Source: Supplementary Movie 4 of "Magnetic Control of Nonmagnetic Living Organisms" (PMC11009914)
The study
The authors suspend living organisms that are not themselves magnetic (C. elegans worms, bacteria, sperm) in a dilute water-based dispersion of iron oxide (Fe3O4) nanoparticles, a ferrofluid, and test whether uniform or gradient magnetic fields affect their orientation or position.

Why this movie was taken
It belongs to the gradient-field experiments with permanent magnets. A droplet of ferrofluid (about 0.5% nanoparticles by volume) containing wild-type N2 C. elegans is imaged with a 5 × 5 square array of disk-shaped neodymium magnets, each 1.5 mm across, neighbours having opposite polarity. The array leaves a 4 × 4 lattice of gaps; field strength varies across it. The magnets are the large black disks. There is no fluorescent marker; the image is greyscale. The worms' developmental stage is not stated for this movie. The file opens with a title card, then a single panel. Playback is labelled three times real time; no clock is printed. Scale bar 1 mm.

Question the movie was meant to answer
Where are the worms relative to the magnets and gaps, and how do they move or change position over time, if at all?

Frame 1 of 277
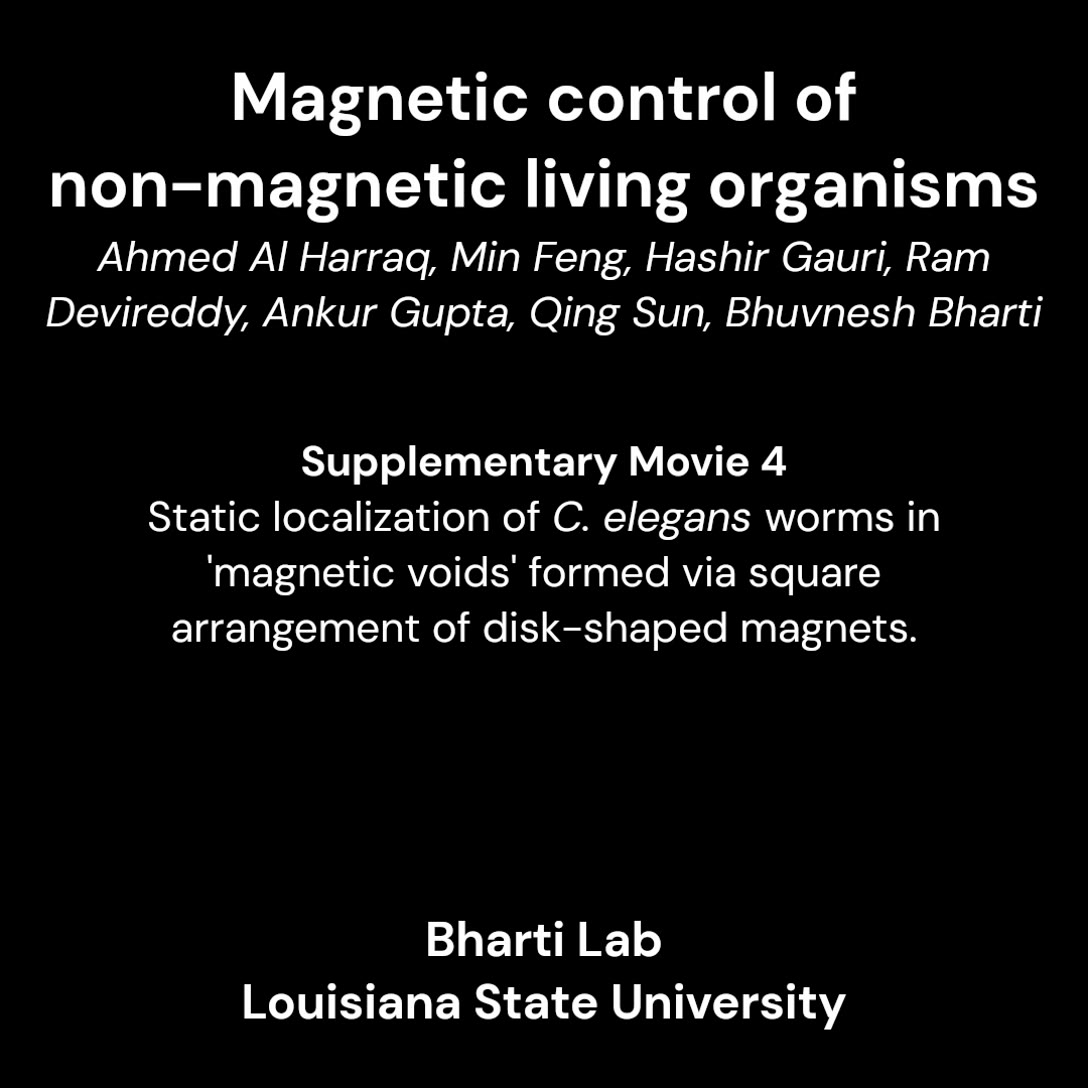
The system is a population of wild-type C. elegans swimming in a ferrofluid. Each worm bends as its body-wall muscles contract alternately on the dorsal and ventral sides, driven by motor neurons, and stretch feedback helps carry the bends along the body. In water, adults are known to thrash at about 2 Hz, which would look roughly three times faster at this playback speed.

Worm tissue is mostly water and is almost non-magnetic, whereas the suspended Fe3O4 particles magnetise and are drawn toward strong field. A body that displaces this fluid should therefore be pushed toward weak field, as a bubble is pushed upward in water. This negative magnetophoresis needs no sensing by the worm. The gaps between alternating magnets should be the low-field pockets, so the experiment asks whether that push can hold an animal that is actively swimming. Behavioural avoidance, settling, crowding or drying of the droplet could also affect where worms gather. Magnetic sensing through AFD neurons has been reported in C. elegans but is disputed.

No worms are visible yet, since this frame is only the title card. Its "static localization" in "magnetic voids" is the authors' conclusion, so the animals' starting positions, vigour and stage remain unknown.

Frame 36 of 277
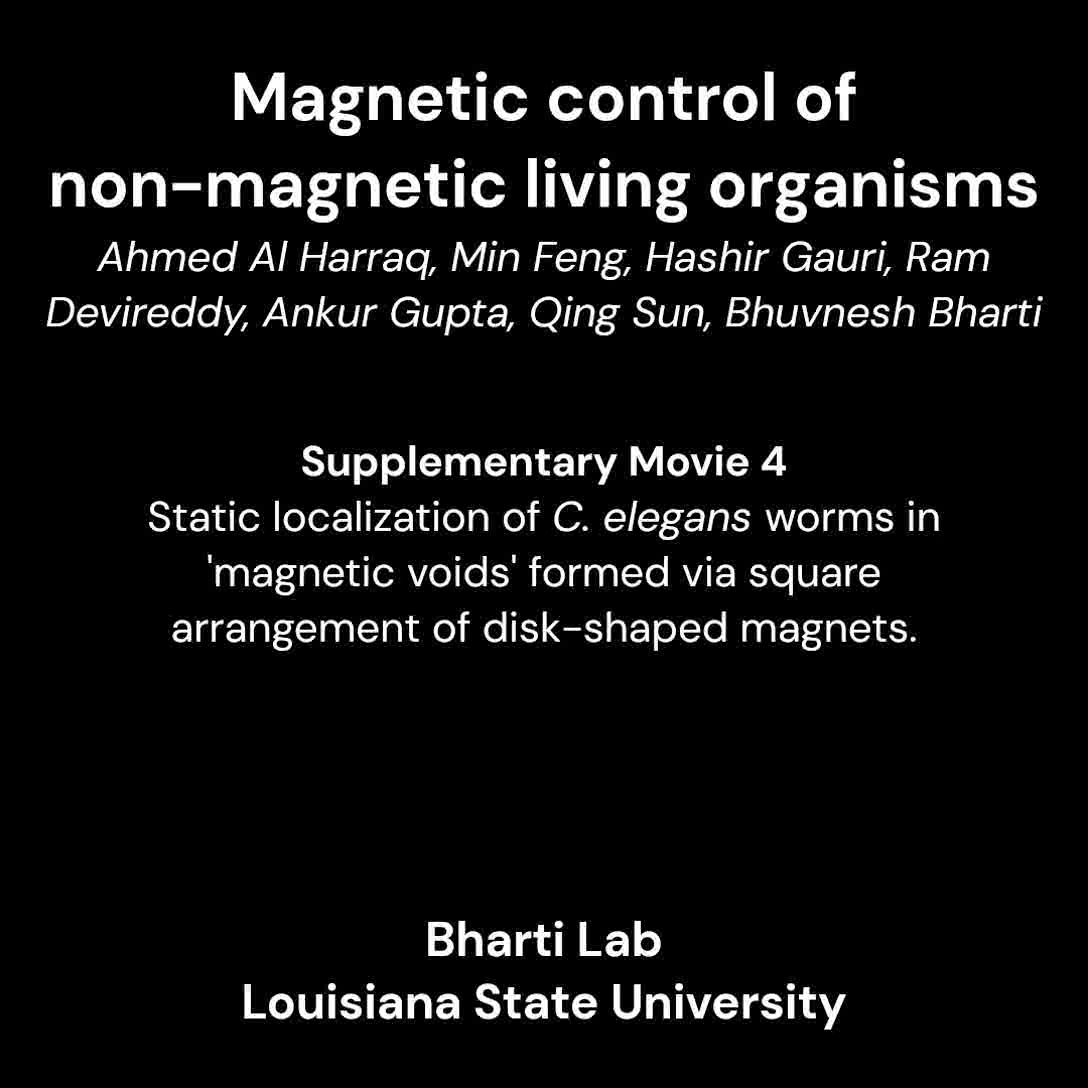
The worms are still out of view: the title card persists through frame 36, so this stretch says nothing about where the animals sit or how they move, and it should not be counted as observation time or as evidence that they stay put.

One point is worth settling before they appear. "Static" can only sensibly describe a worm's position, because a healthy animal held in a low-field gap would probably keep bending its body there. Magnetic confinement would therefore look like continued thrashing with little net travel and repeated turning back at the gap's edges. A worm that lies still could instead be quiescent, exhausted, injured or stuck to the surface, and its location alone would not show that the field is holding it. If the worms are already in the gaps when the recording opens, the movie can test whether they are retained, but not how they got there.

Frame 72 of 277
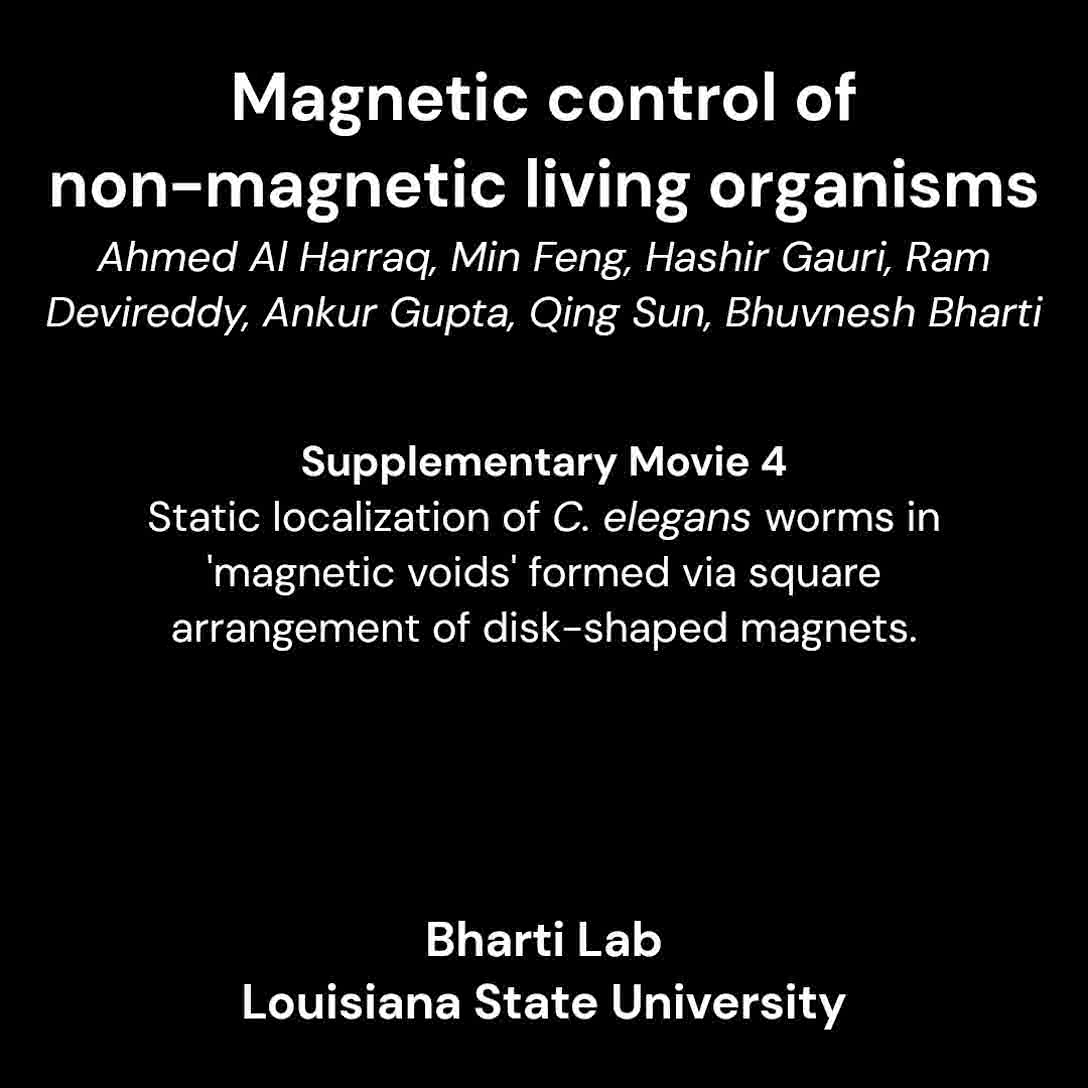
The worms remain out of view because the title card persists through frame 72, so this interval adds nothing about their position, movement or health, and none of it counts as time spent in a gap.

What matters when they appear is scale. Wild-type adults are known to be about 1 mm long and first-stage larvae about 0.25 mm, while each magnet here is 1.5 mm across. A gap between four disks is therefore probably close to an adult's body length, so a large worm might have to bend or curl to keep its whole body in weak field, whereas a larva could swim freely inside one. The magnetic push grows with body volume, but so does the muscle available to resist it, so stage could affect how well animals are held. Body length against the 1 mm scale bar should give a rough indication of stage.

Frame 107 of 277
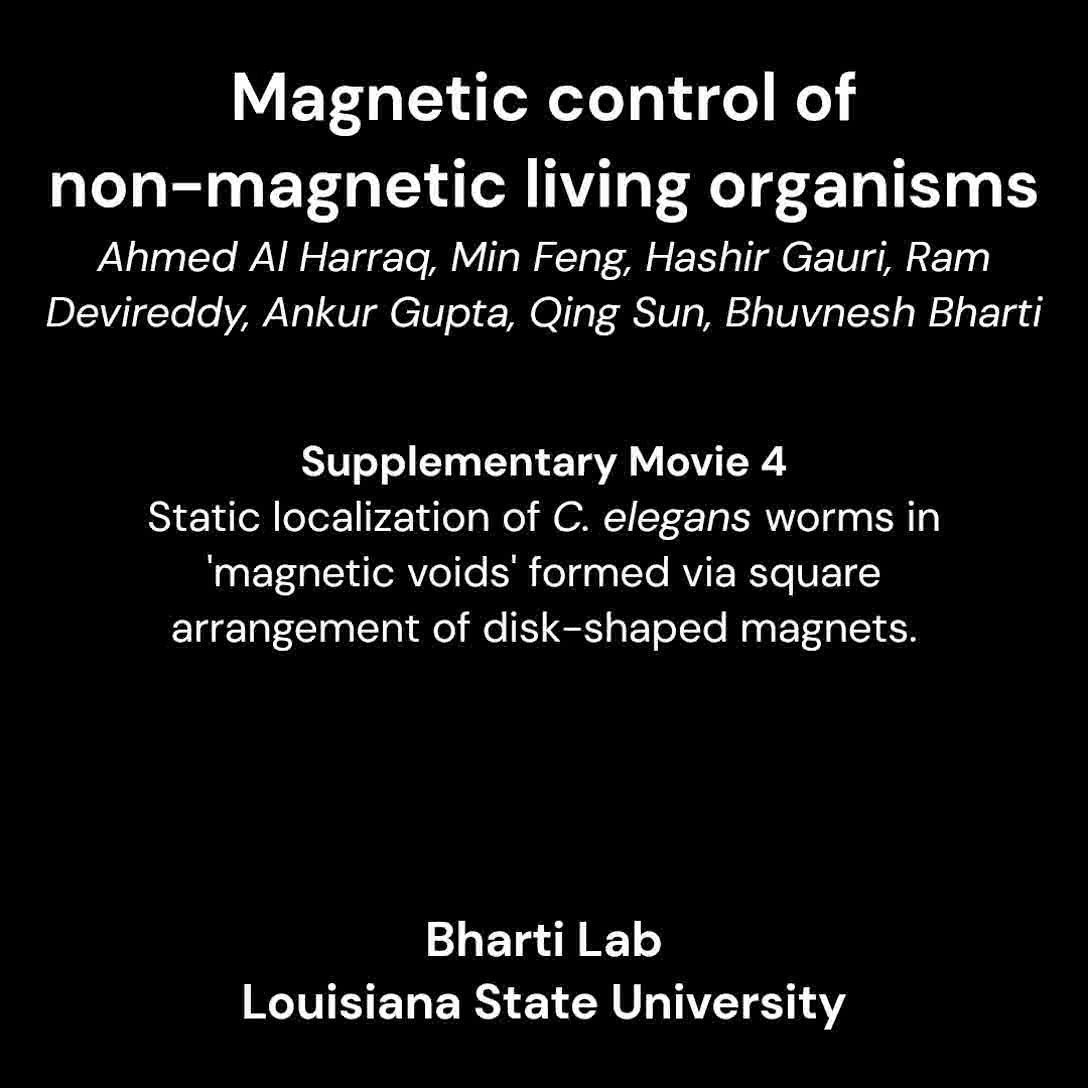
The worms are still hidden behind the title card through frame 107, so nothing can yet be said about their behaviour or position, and this interval again adds no observation time.

One refinement to my earlier size estimate: if the disks touch, the largest circle that fits between four of them is only about 0.6 mm across, well short of an adult's length, although the narrow corners of the gap reach farther. A straight adult could therefore extend toward stronger field at its ends.

Visibility matters too. If the magnets block light from below, a worm above a disk may be hard to see while one in a gap stands out, so an apparent shortage of worms over the magnets would not by itself show exclusion. Worms seen reaching a disk's edge and turning back, or being carried back, would be better evidence.

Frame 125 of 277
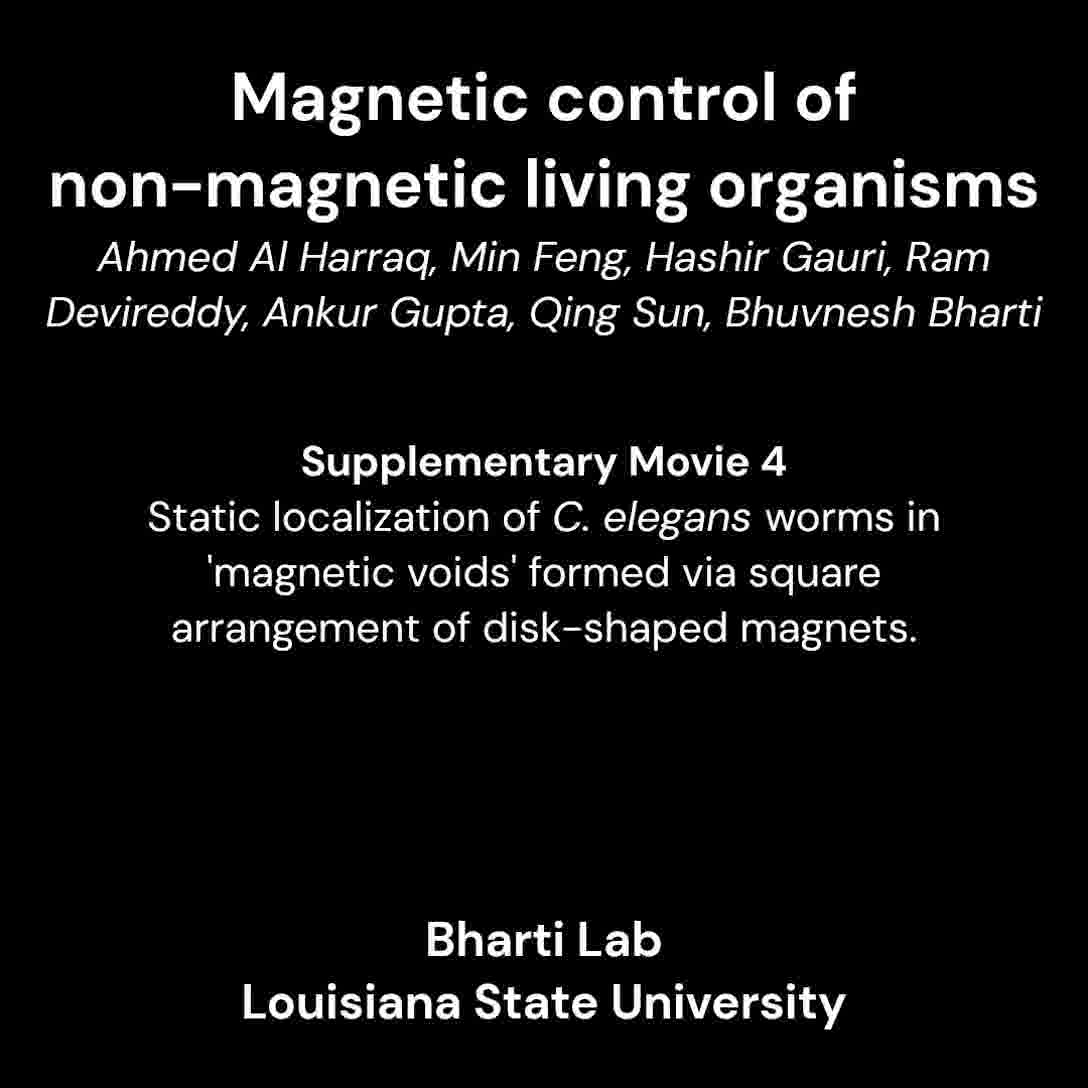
The worms stay out of view because the title card persists through frame 125, so the system shows no change that can be interpreted, and this interval again adds no time spent in or out of a gap.

One prediction can be sharpened before they appear. With neighbours of opposite polarity, the four magnets around a gap should largely cancel at its centre, while the field should be strong near the disk edges, including where opposite poles sit side by side. Each gap would then be a separate pocket, and a worm moving to the next would have to swim through strong field, against the push, before being drawn down the far side. If worms are seen crossing between gaps, their thrashing can beat the magnetic push at least sometimes; if vigorous swimmers never cross, confinement becomes more credible.

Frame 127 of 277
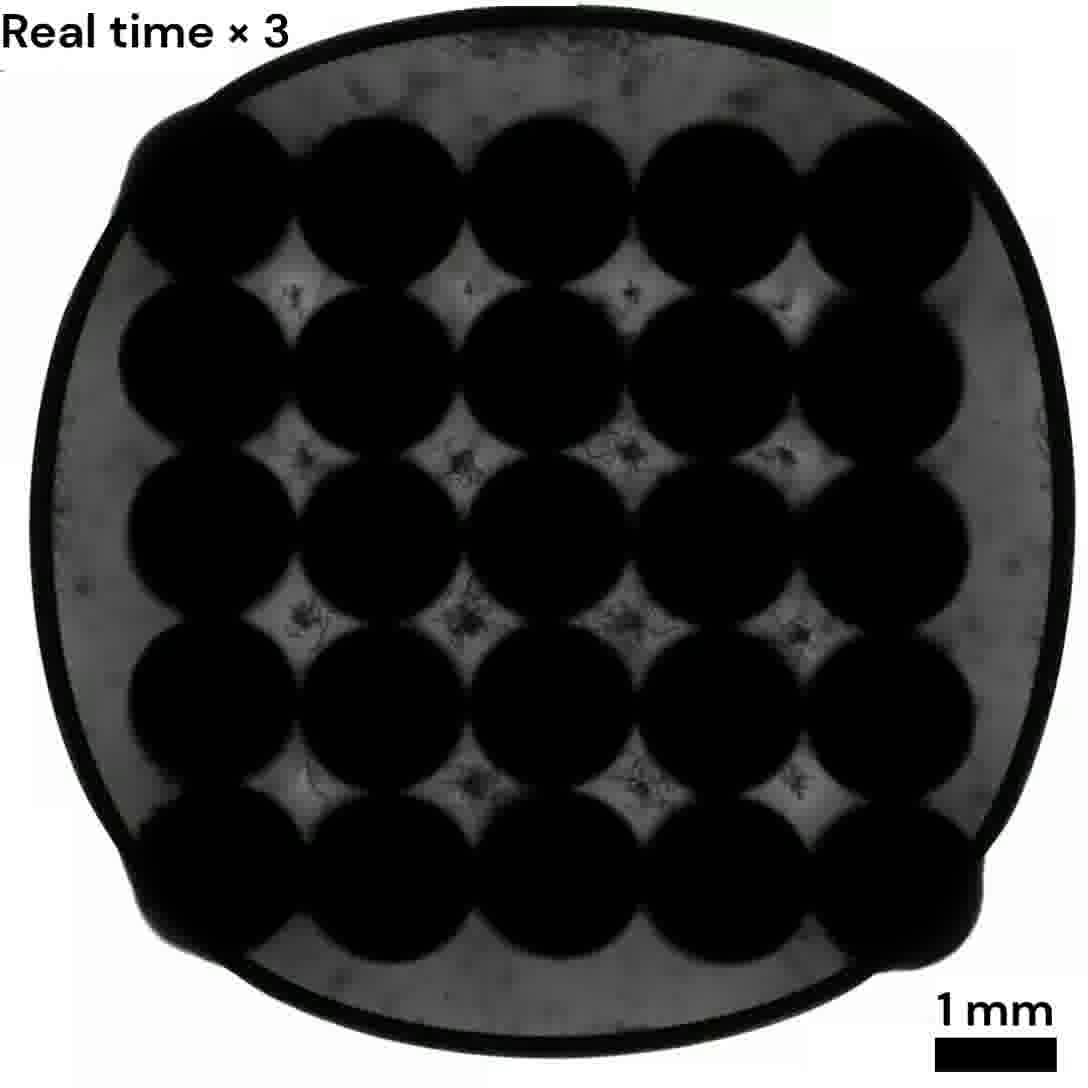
The worms are already gathered in the gaps when the recording opens, so the movie can test whether they are held but not how they arrived. All 16 gaps hold something: 15 have compact dark material near the middle, with thread-like bodies resolvable in many, while one corner gap shows only a single curved body and no dark core. The larger tangles lie mostly in interior gaps, and several gaps in one outer row, like that corner gap on the opposite side, are sparsely filled, so the pockets did not collect worms equally.

Opaque magnets could hide worms above them, but not explain why bodies within a gap cluster centrally and leave clearer fluid near the disk edges. That fits a push toward weak field at each centre. Wild-type N2 are known to be mostly solitary on food, and sociability alone would not place one cluster per gap, though tangling may help hold a clump together.

The clearest bodies span roughly 0.3–0.4 mm, suggesting larvae, unless parts are hidden. Dark cores may include eggs, debris or dead worms, which would be pushed too. Vigour cannot be judged from one frame.

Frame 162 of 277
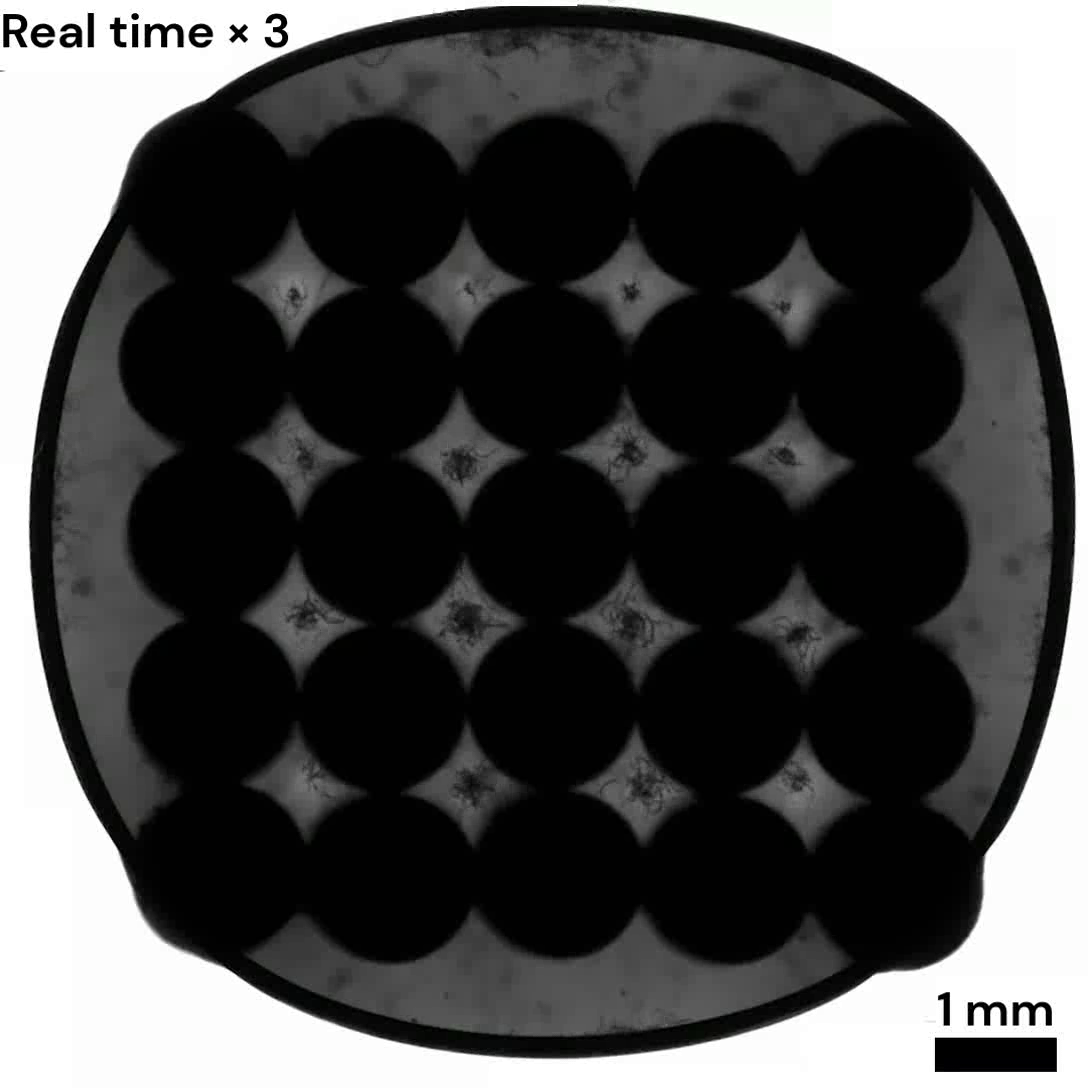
The worms are alive and actively bending while their clusters stay put, which is what confinement of position without paralysis should look like. Bodies around the dark cores curl, straighten and reappear in new postures throughout the interval, yet every cluster remains near the middle of its gap. A steady magnetic push would not keep re-bending a limp body, so body-wall muscle is probably driving these changes.

In one interior gap, bodies extend into a corner between magnets, then the group is compact again. That fits swimmers being returned toward weak field, although turning back or tangling with neighbours could do the same, and individuals cannot be followed. No worm is seen crossing to another gap, but the disks could hide a passage.

Thread-like bodies are also visible outside the array, near the droplet's rim, so not all worms are in gaps. Field should fall off there too, so this does not contradict the magnetic explanation. The fuller-looking clusters partly reflect sharper compression and are not evidence of recruitment.

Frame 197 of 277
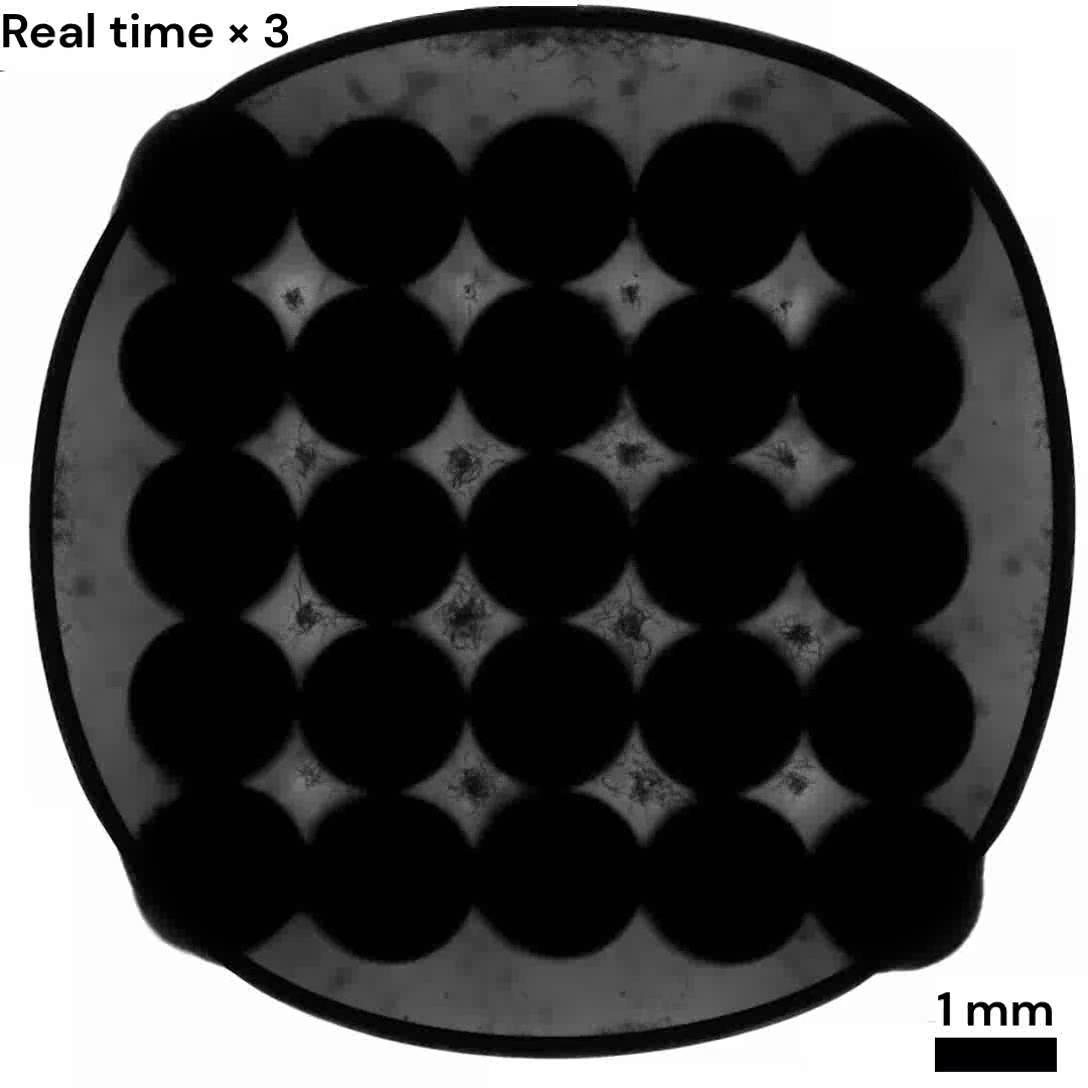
The worms keep moving without dispersing, so the population looks close to a steady state in which swimming effort changes posture more than location. In one interior gap a body arcs out beside the dark core, is less exposed, arcs out again, and by frame 197 lies curled close to it. In neighbouring gaps the fringe also loosens and tightens. Such repeated excursions fit muscle-driven swimming against a push that strengthens away from the low-field centre, although tangling or active turning could also limit them.

Several cores sit off-centre and keep nearly the same offset. The magnets are evenly spaced, so irregular packing is unlikely to be the reason. The offsets mostly lean toward the middle of the array and are largest, about 0.13–0.18 mm, in the corner gaps. The outer gaps lack further magnets on one side, which probably shifts their field minimum inward, but viewing angle could contribute, and a single clump stuck to the surface would also keep its place. Large and small groups keep their relative sizes, and no transfer between gaps is visible.

Worms at the droplet rim also change posture, so activity is not confined to the gaps. The longest exposed arcs reach roughly 0.5 mm, so my earlier length estimate was probably low for some animals, though larvae remain plausible.

